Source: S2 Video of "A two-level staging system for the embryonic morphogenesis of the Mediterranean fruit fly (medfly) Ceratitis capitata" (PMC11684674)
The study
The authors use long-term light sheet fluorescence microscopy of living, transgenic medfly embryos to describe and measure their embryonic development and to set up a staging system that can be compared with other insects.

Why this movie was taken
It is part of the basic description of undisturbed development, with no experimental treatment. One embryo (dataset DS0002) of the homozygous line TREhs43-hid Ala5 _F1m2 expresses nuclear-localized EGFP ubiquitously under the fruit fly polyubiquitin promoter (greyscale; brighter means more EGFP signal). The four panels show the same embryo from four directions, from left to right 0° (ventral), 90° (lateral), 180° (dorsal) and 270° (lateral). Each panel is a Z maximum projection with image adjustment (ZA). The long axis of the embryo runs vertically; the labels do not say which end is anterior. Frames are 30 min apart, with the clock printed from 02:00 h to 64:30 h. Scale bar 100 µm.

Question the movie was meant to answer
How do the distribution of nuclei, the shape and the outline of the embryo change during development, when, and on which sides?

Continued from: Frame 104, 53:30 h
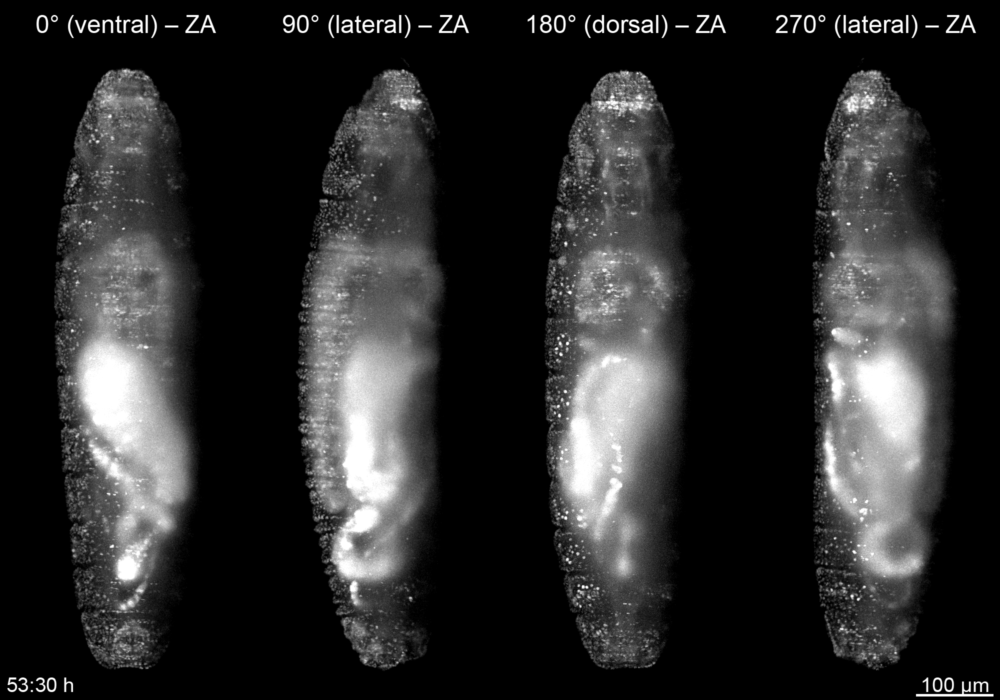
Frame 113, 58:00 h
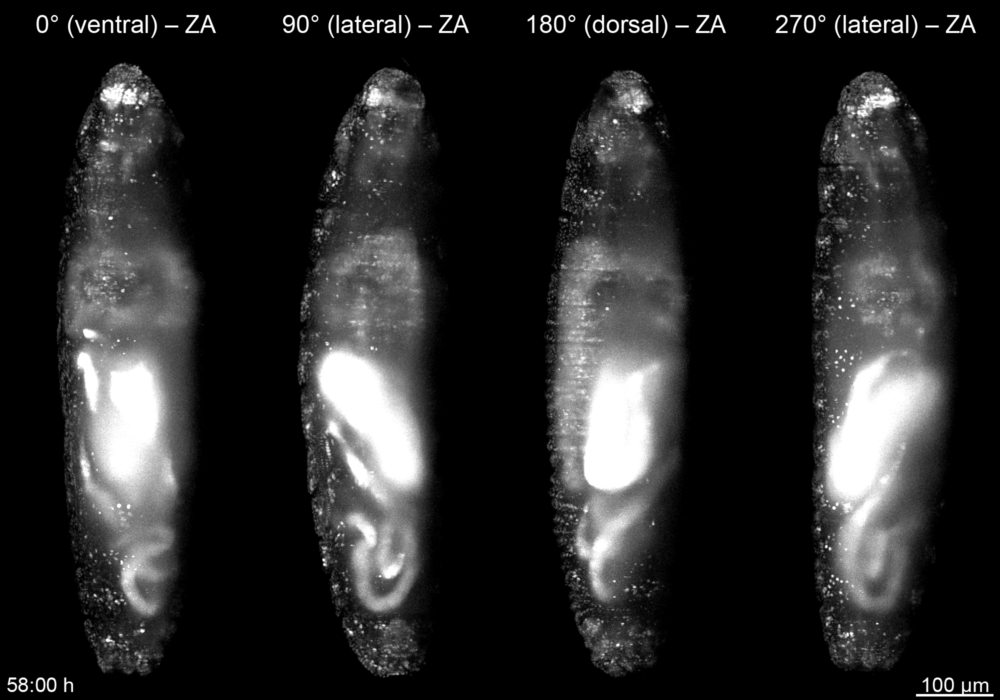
The embryo begins to roll back and forth inside its shell, probably as its muscles produce stronger movements. It held its orientation until 56:30 h, apart from a head drawn back by about 8 µm in one view at 54:30 h. By 57:00 h it had rolled part of a quarter turn, bringing the belly toward 90°. By 57:30 h it had swung back past its starting orientation, so the ventral nerve-cord region lay at the edge of the 0° view. By 58:00 h it had swung out again, farther, and the belly now lies between 90° and 180°. The head collar and gut turned too, so the whole body rolled. Such reversals after brief twitches fit muscle activity better than a slow tissue rearrangement, though 30-min sampling cannot resolve individual contractions.

The nerve cord keeps condensing, from about 360 µm at 53:30 h to about 330 µm.

The gut also remodelled. The yolk chamber became more sharply bounded by 56:00 h and brighter relative to the body, and the posterior ring opened into longer limbs at 56:30 h, before the main roll, then became nested loops by 58:00 h. Peristalsis probably contributes. Beaded lines beside the chamber now look smooth and continuous; they may be Malpighian tubules or narrow gut with fluorescent contents, weakening my gut-wall nuclei reading.

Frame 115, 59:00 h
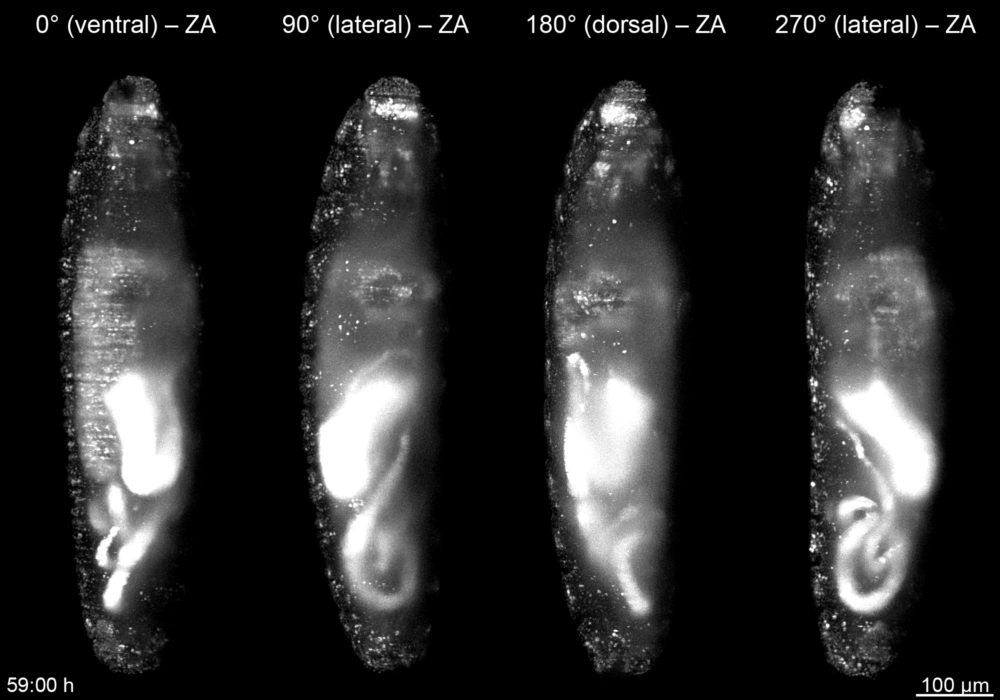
The embryo rolls back the way it came, revisiting orientations it held earlier. The banded ventral nerve-cord region lay toward the edge of the 180° view at 58:00 h and nearly faced 90° at 58:30 h, while paired brain lobes and presumed Malpighian tubules faced 270°, as at 57:00 h. It now lies to one side in the 0° view, and all four views closely match those of 57:30 h. The shortest path covers about a third of a turn in the hour, so the larva is probably rocking between a few positions; intermediate movements are unknown.

The yolk chamber and posterior loops turned together. Compared with 57:30 h, when the body faced the same way, the gut keeps its layout, and the posterior loops hold only slightly more of the bright contents, so rearrangement is modest and probably peristaltic.

At 58:30 h the head was blunt and drawn back by roughly 30 µm in the 0° view but extended at 270°. Since the views are recorded in sequence, this shows quick head retraction, strengthening the case for muscle contraction.

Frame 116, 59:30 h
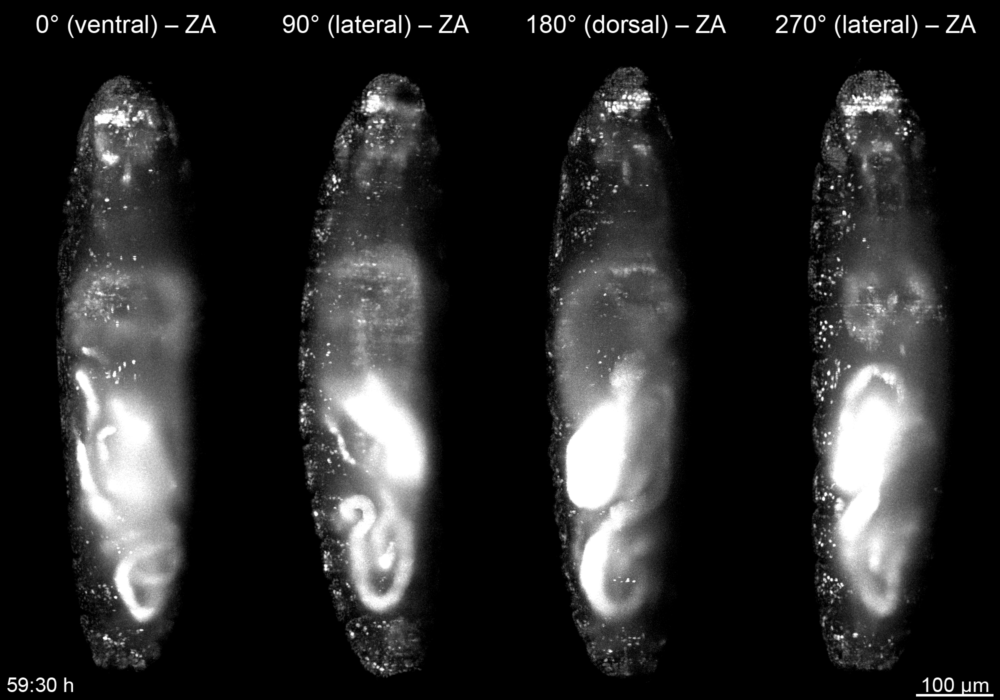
The larva rolls again by somewhere between a third and half a turn, and its gut begins to pass contents backward. The paired brain lobes now face 270°, and a faint striated band with a midline streak, probably the front of the nerve cord, faces 90°. All four views match those of 58:00 h better than any rotated arrangement, so the body has swung back to a position it held earlier. This supports rocking, with somatic muscle as the likely motor, although the path between frames is unknown.

Rotation does not explain all the gut change. Against 58:00 h, at about the same orientation, the diagonal yolk chamber keeps its place but the hooked posterior loop is far brighter and more tightly curled. Summed over the four views, which largely removes the effect of turning, the posterior loops' share of the bright gut signal rose from roughly a sixth at 58:00 h to a quarter at 59:00 h and a third now. Visceral muscle probably moved luminal yolk into them; concentration of the contents already there could contribute.

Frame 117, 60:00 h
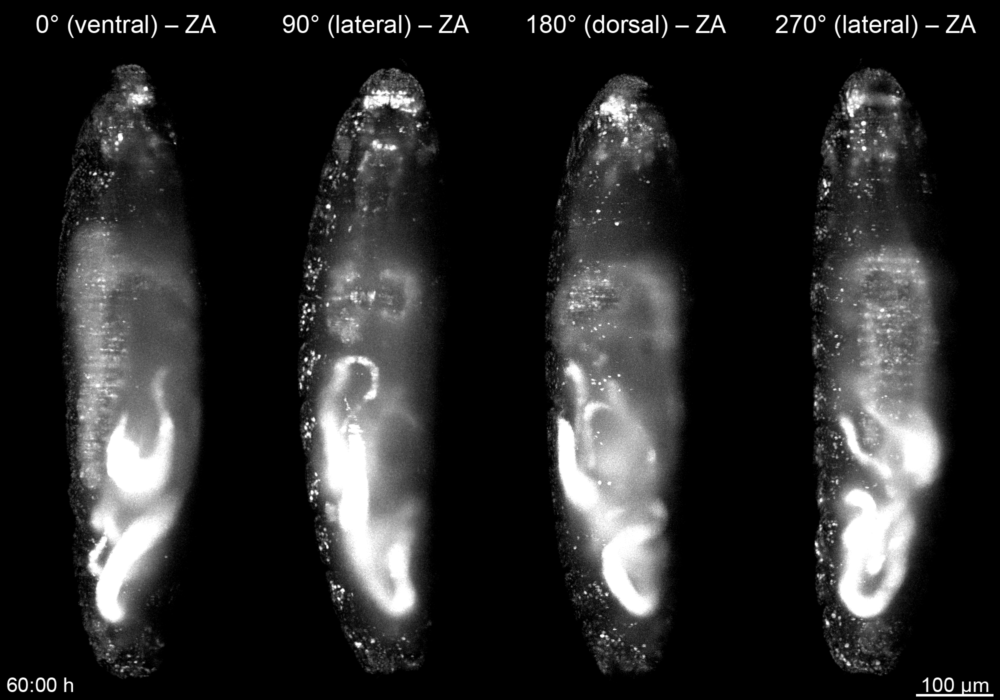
The embryo swings through roughly another half-turn inside its shell and, more importantly, its midgut keeps pushing contents backward. The nerve-cord region and hooked gut loop that faced 90° now face 270°, while the brain lobes moved the opposite way. The cord again lies to one side of the 0° view, and the four views match those of 59:00 h, so the larva is probably rocking back and forth, though a further turn in the same direction remains possible.

Rotation does not explain the gut change. In matched views, the broad yolk chamber has shrunk into a cup with narrow limbs, while the posterior loop has thickened and brightened until much of its dark centre is filled. Summed over all four views, the posterior loops now hold about two fifths of the bright gut signal, up from a third at 59:30 h and about a fifth at 58:30 h. The brain is no brighter than at 59:00 h, so a change of illumination or display is an unlikely cause. Probably visceral muscle contractions drove luminal yolk, perhaps carrying EGFP from dying cells, into the posterior gut. This continues the transfer that began at 59:00–59:30 h.

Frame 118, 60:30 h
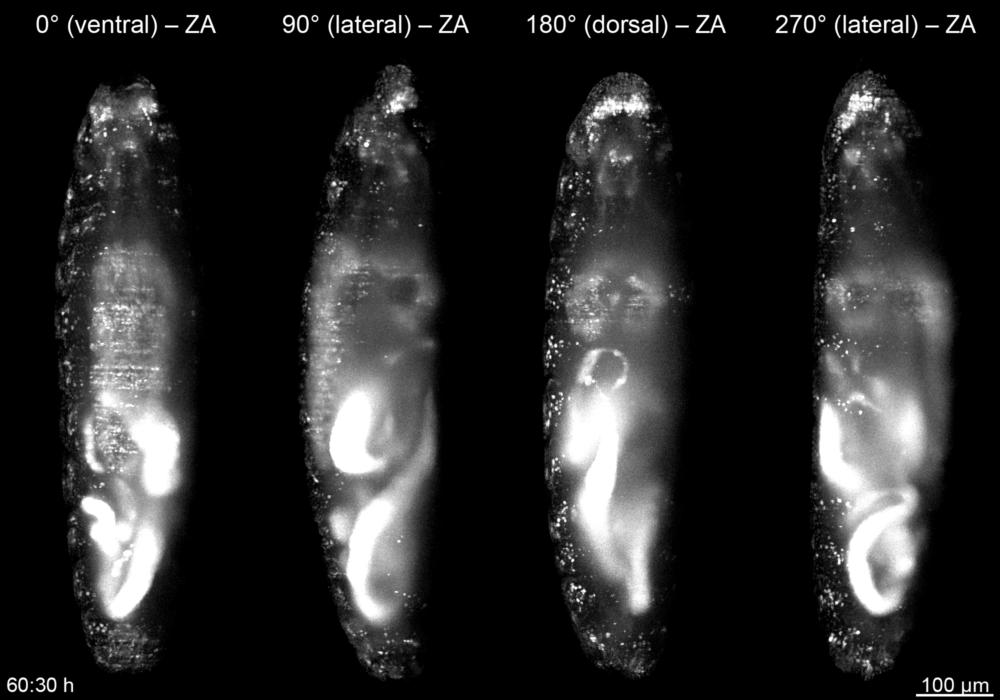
The larva rolls again inside its shell, by up to about a quarter turn, while its midgut keeps most of the transferred contents in the posterior loops. The ventral nerve cord, which faced 270°, now faces 0°, and the brain lobes and the presumed Malpighian tubule arch have moved from 90° to 180°. Head, cord and gut turned together, again fitting somatic muscle contraction, although the number and direction of movements between frames are unknown.

Rotation leaves some gut change unexplained. In matched views, the anterior chamber has thickened from a slender-limbed cup into a compact mass, while the filled posterior loop has opened into separate bright limbs with a dark centre. Summed over the four views, however, the posterior share of the bright gut signal is only slightly lower than at 60:00 h, close to two fifths. The chamber and loop have therefore mainly changed shape, by visceral muscle or bending, with at most a small return of contents forward. The backward transfer has not been undone.

The head bends in the 90° view but has a blunt, notched tip at 0°, suggesting movement between the sequential views.

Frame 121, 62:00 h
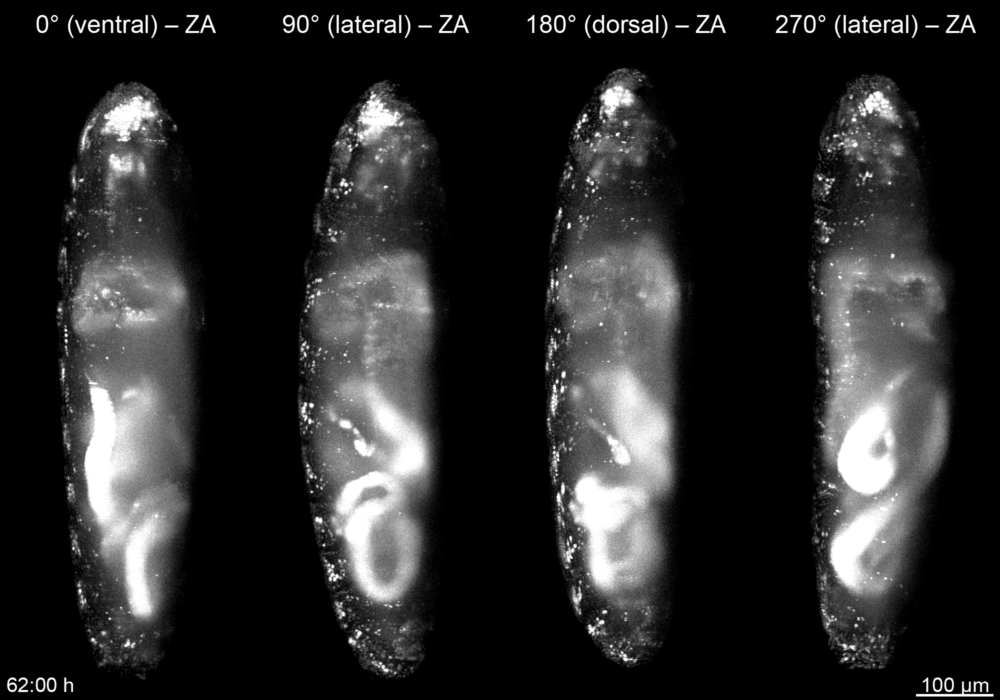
The larva rocks back and forth inside its shell, then rolls much further, driven probably by somatic muscle. Its ventral nerve cord, facing 0° at 60:30 h, shifts toward 270° by 61:00 h and swings back past 0° toward 90° by 61:30 h. By 62:00 h the cord's midline streak lies between 90° and 180°, with brain lobes opposite at 0°: at least about a third of a turn. This supports the earlier rocking interpretation. At 62:00 h the 90° and 180° views look nearly alike, so the body probably rolled between those recordings.

The head was drawn back by roughly 30 µm in the 90° view at 61:00 h but extended in others, again fitting quick retraction.

The gut keeps its overall layout. In roughly matched views, the chamber changes from a compact mass at 61:00 h to a curl with a small dark centre, and the posterior loop looks more ring-like. The posterior loops held about two fifths of the bright gut signal through 61:30 h and about a third by 62:00 h, because they dimmed while the chamber did not gain much. That fits local visceral-muscle reshaping and the start of fading in the loops more than contents returning forward, though viewing angle may contribute.

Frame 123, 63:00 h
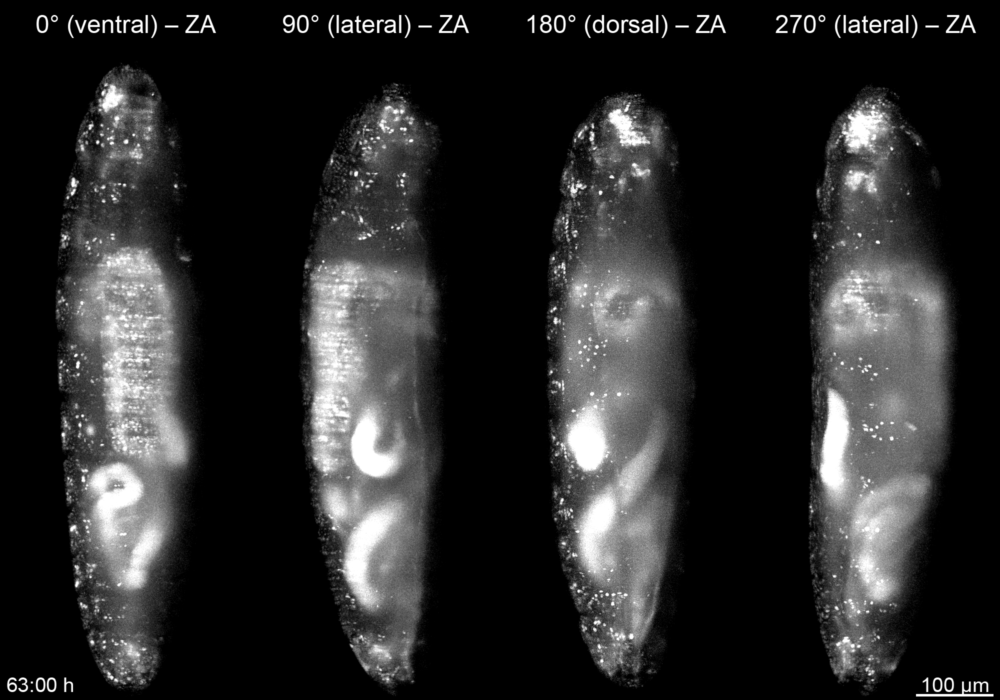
The larva makes a small roll, then about a half-turn inside its shell, probably by somatic muscle contraction. Its ventral nerve cord, between 90° and 180° at 62:00 h, squarely faces 180° by 62:30 h and 0° by 63:00 h; direction and intermediate movements are unknown. The head is extended in the 0° view but drawn back by roughly 25 µm or more in the others, while the tail reaches farther back than at 62:00 h. This fits lengthwise stretching and sliding as well as rolling.

Facing the objective, the cord shows as a nuclei-packed band roughly 270 µm long, ending well short of the tail. That supports the earlier nerve-cord identification and suggests advanced condensation, although its transverse stripes may partly be motion during the stack.

Rotation does not account for all the gut change. In views matched by the half-turn, the compact midgut chamber opened into a C, and the posterior oval broke into a small coil and a separate bright limb, probably through visceral-muscle churning or bending.

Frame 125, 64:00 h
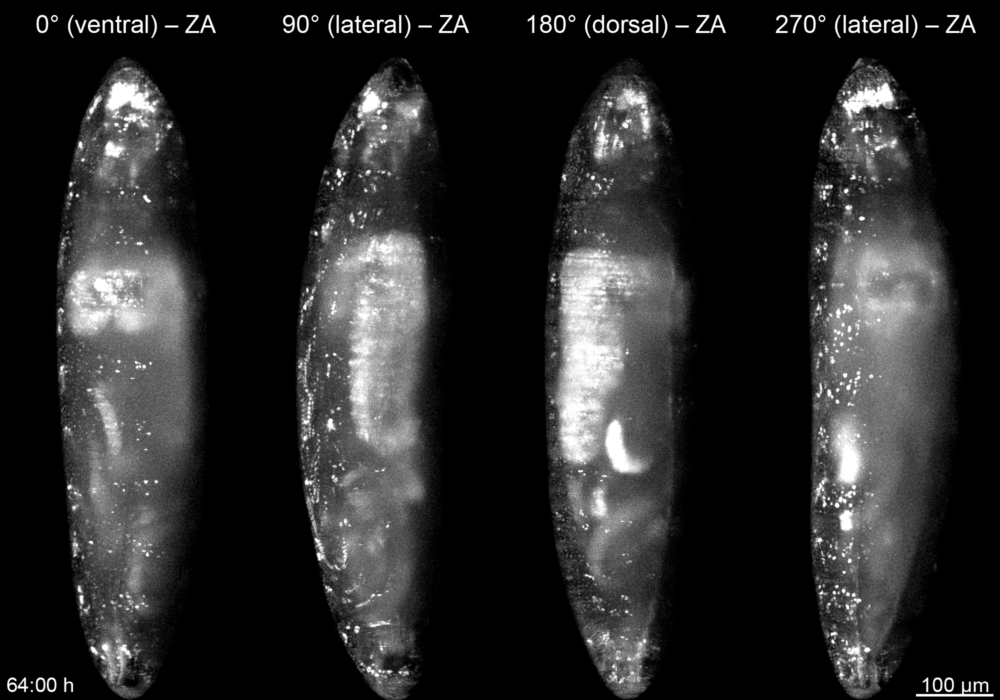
The larva holds its belly-to-0° orientation through 63:30 h, then rolls roughly a third of a turn, probably by somatic muscle contraction. By 64:00 h its nerve cord lies between 90° and 180°, with the paired brain lobes opposite. Chains of closely spaced spots along the 90° flank are probably nuclei recorded repeatedly as the body slid during the stack, although rows of tracheal cells are possible.

After 63:30 h the larva also lengthens, by at least about 30 µm averaged over the views, to about 845 µm or more, the tail reaching the frame's edge. It fills a smooth, tapered outline in all four views, as long as the blastoderm once was, so it probably now presses against both ends of the shell. Agreement among views suggests more sustained extension than the brief head movements before. Swallowed fluid could help inflate it before hatching, but muscular stretching is sufficient.

The posterior gut loop fades by 63:30 h, while orientation is unchanged, so rotation does not explain it. It fades relative to the nerve cord and brain; their own apparent brightening is not evidence of more EGFP, because each frame is scaled to a common mean. The chamber narrows from a C to a crescent. Yolk and fluorescent contents are probably being redistributed, diluted or digested; no expulsion is visible.

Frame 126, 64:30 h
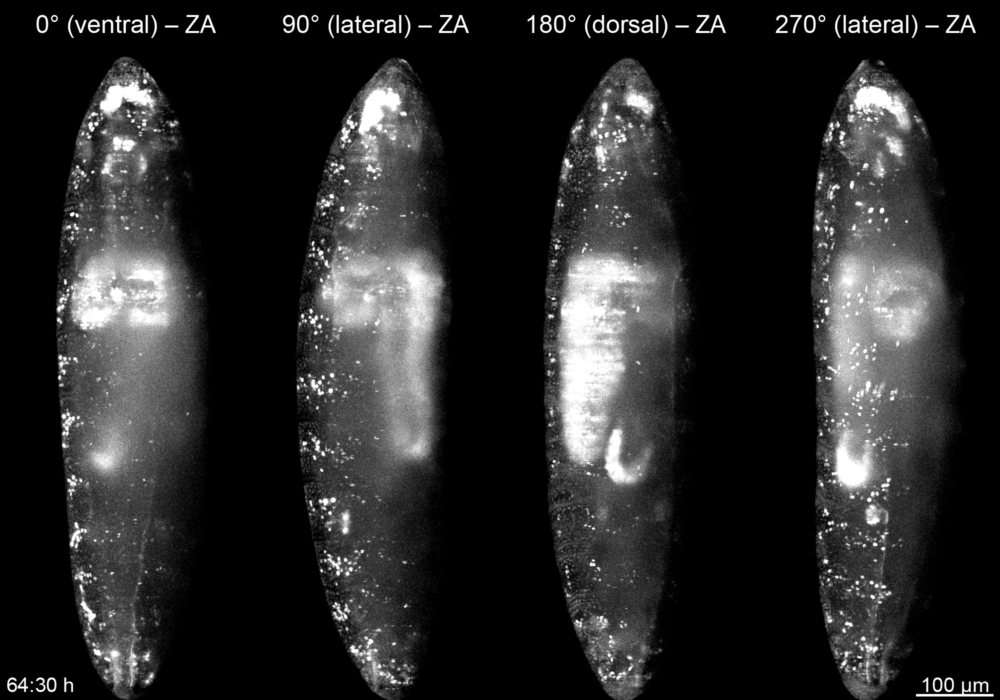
The larva is comparatively quiet, holding the stretched shape it reached by 64:00 h and nearly the same orientation. The nerve cord stays off-centre in the 180° view and the brain lobes mainly face 0°. Only the 90° view differs much: the cord now lies nearer its edge and the chains of spots have become discrete nuclei. This favours nuclei smeared by body movement at 64:00 h over rows of tracheal cells.

The gut continues changing without a major roll. Its bright crescent becomes an open U, seen from both 180° and 270°, while the faint loops behind it almost disappear. Visceral muscle probably bends the tube and shifts its contents; dilution or digestion could explain the fading.

Fine lines run toward the tail in the 0° and 270° views, probably dorsal tracheal trunks leading to the posterior spiracles, although gas filling cannot be judged. Ventral transverse ridges remain clear. The larva looks anatomically advanced but has not hatched by the movie's end.

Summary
The medfly egg turns a syncytium into a moving larva through ordered changes in its cells and tissue sheets, followed here by nuclear EGFP. Nuclei reached the surface by 03:30 h, as the cytoplasm briefly drew back from both poles, formed a dense blastoderm by 05:30 h and divided in an apparent trunk-to-pole wave at 06:00–06:30 h. Rearrangement was first hinted at 12:30 h, and gastrulation unfolded between 13:00 and 14:30 h. The germband extended fastest around 15:00–16:00 h, folding the trunk over the back while the presumed amnioserosa was displaced to the flanks. It retracted mainly at 26:30–30:30 h, leaving the amnioserosa over the dorsal yolk. Dorsal closure and head involution followed; the dorsal yolk window was gone by 41:00 h, and published staging of this embryo puts full epidermal fusion at 43:30 h (PMC9200851). The midgut then folded from 43:30 h and coiled, while the nerve cord shortened from about 360 µm at 53:30 h to 270 µm by 63:00 h. A brief contraction showed at 53:00 h, and from 57:00 h the body rocked repeatedly, probably by muscle contraction. Gut contents moved backward, then faded. By 64:00 h the larva had stretched to fill a smooth outline; it had not visibly hatched by 64:30 h.

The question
The movie answers this clearly for the large changes and partly for the fine ones. Nuclei went from unresolved (02:00 h) to evenly spread on all sides (05:30 h). They then became regionally distinct: a sunken ventral strip and sparse dorsal nuclei at 14:30 h, dense germband beside sparse flank strips at 25:00 h, and a dorsal sheet at 33:00 h whose yolk window closed by 41:00 h. The outline shortened slightly at 03:30 h, reached about 840 µm by 05:00 h, drew in at both poles from 13:00–13:30 h, gained segmental bulges by 33:00 h, shortened to about 715 µm by 41:00 h and lengthened by 44:30 h and 64:00 h. Sides become uncertain once the body rolls, at 30:30–33:00 h and especially after 57:00 h. Frames share a common mean brightness, so total EGFP cannot be followed over time. Membranes, deep tissues, cell identities and movements between frames remain unresolved.

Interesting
1. The embryo twisted and rocked before obvious muscle activity: the posterior trunk led at 18:30–25:00 h, and at 30:30–33:00 h the body swung out about a quarter turn, back past its start, and partway out again. A second embryo of the study shows similarly slanted amnioserosa strips at 20:00–23:00 h, so the twist may be regular. Tissue forces or weak attachment to the shell could explain this. I am confident of the rotation, not its cause. Imaging membranes and myosin at one-minute intervals, with laser cuts, would test it.

2. The posterior gut loops' share of the bright contents rose from about a fifth at 58:30 h to two fifths at 60:00–61:30 h, then fell to almost nothing by 64:30 h. This suggests sustained backward transfer, then dilution or digestion. I am fairly sure of the transfer, though saturated signal limits the numbers, and less sure of the fading's cause. A yolk dye, spectral imaging and blocking visceral muscle would help.

3. The larva finally reached about 845 µm or more, with its tail at the frame edge, after measuring about 795 µm at 55:00 h. That matches the blastoderm's full length (about 840 µm), so it probably fills the shell end to end shortly before hatching. Inflation by swallowed fluid or muscular stretching could press on the vitelline membrane. The lengthening is clear, the mechanism speculative. Dyed perivitelline fluid and a labelled vitelline membrane would distinguish these.

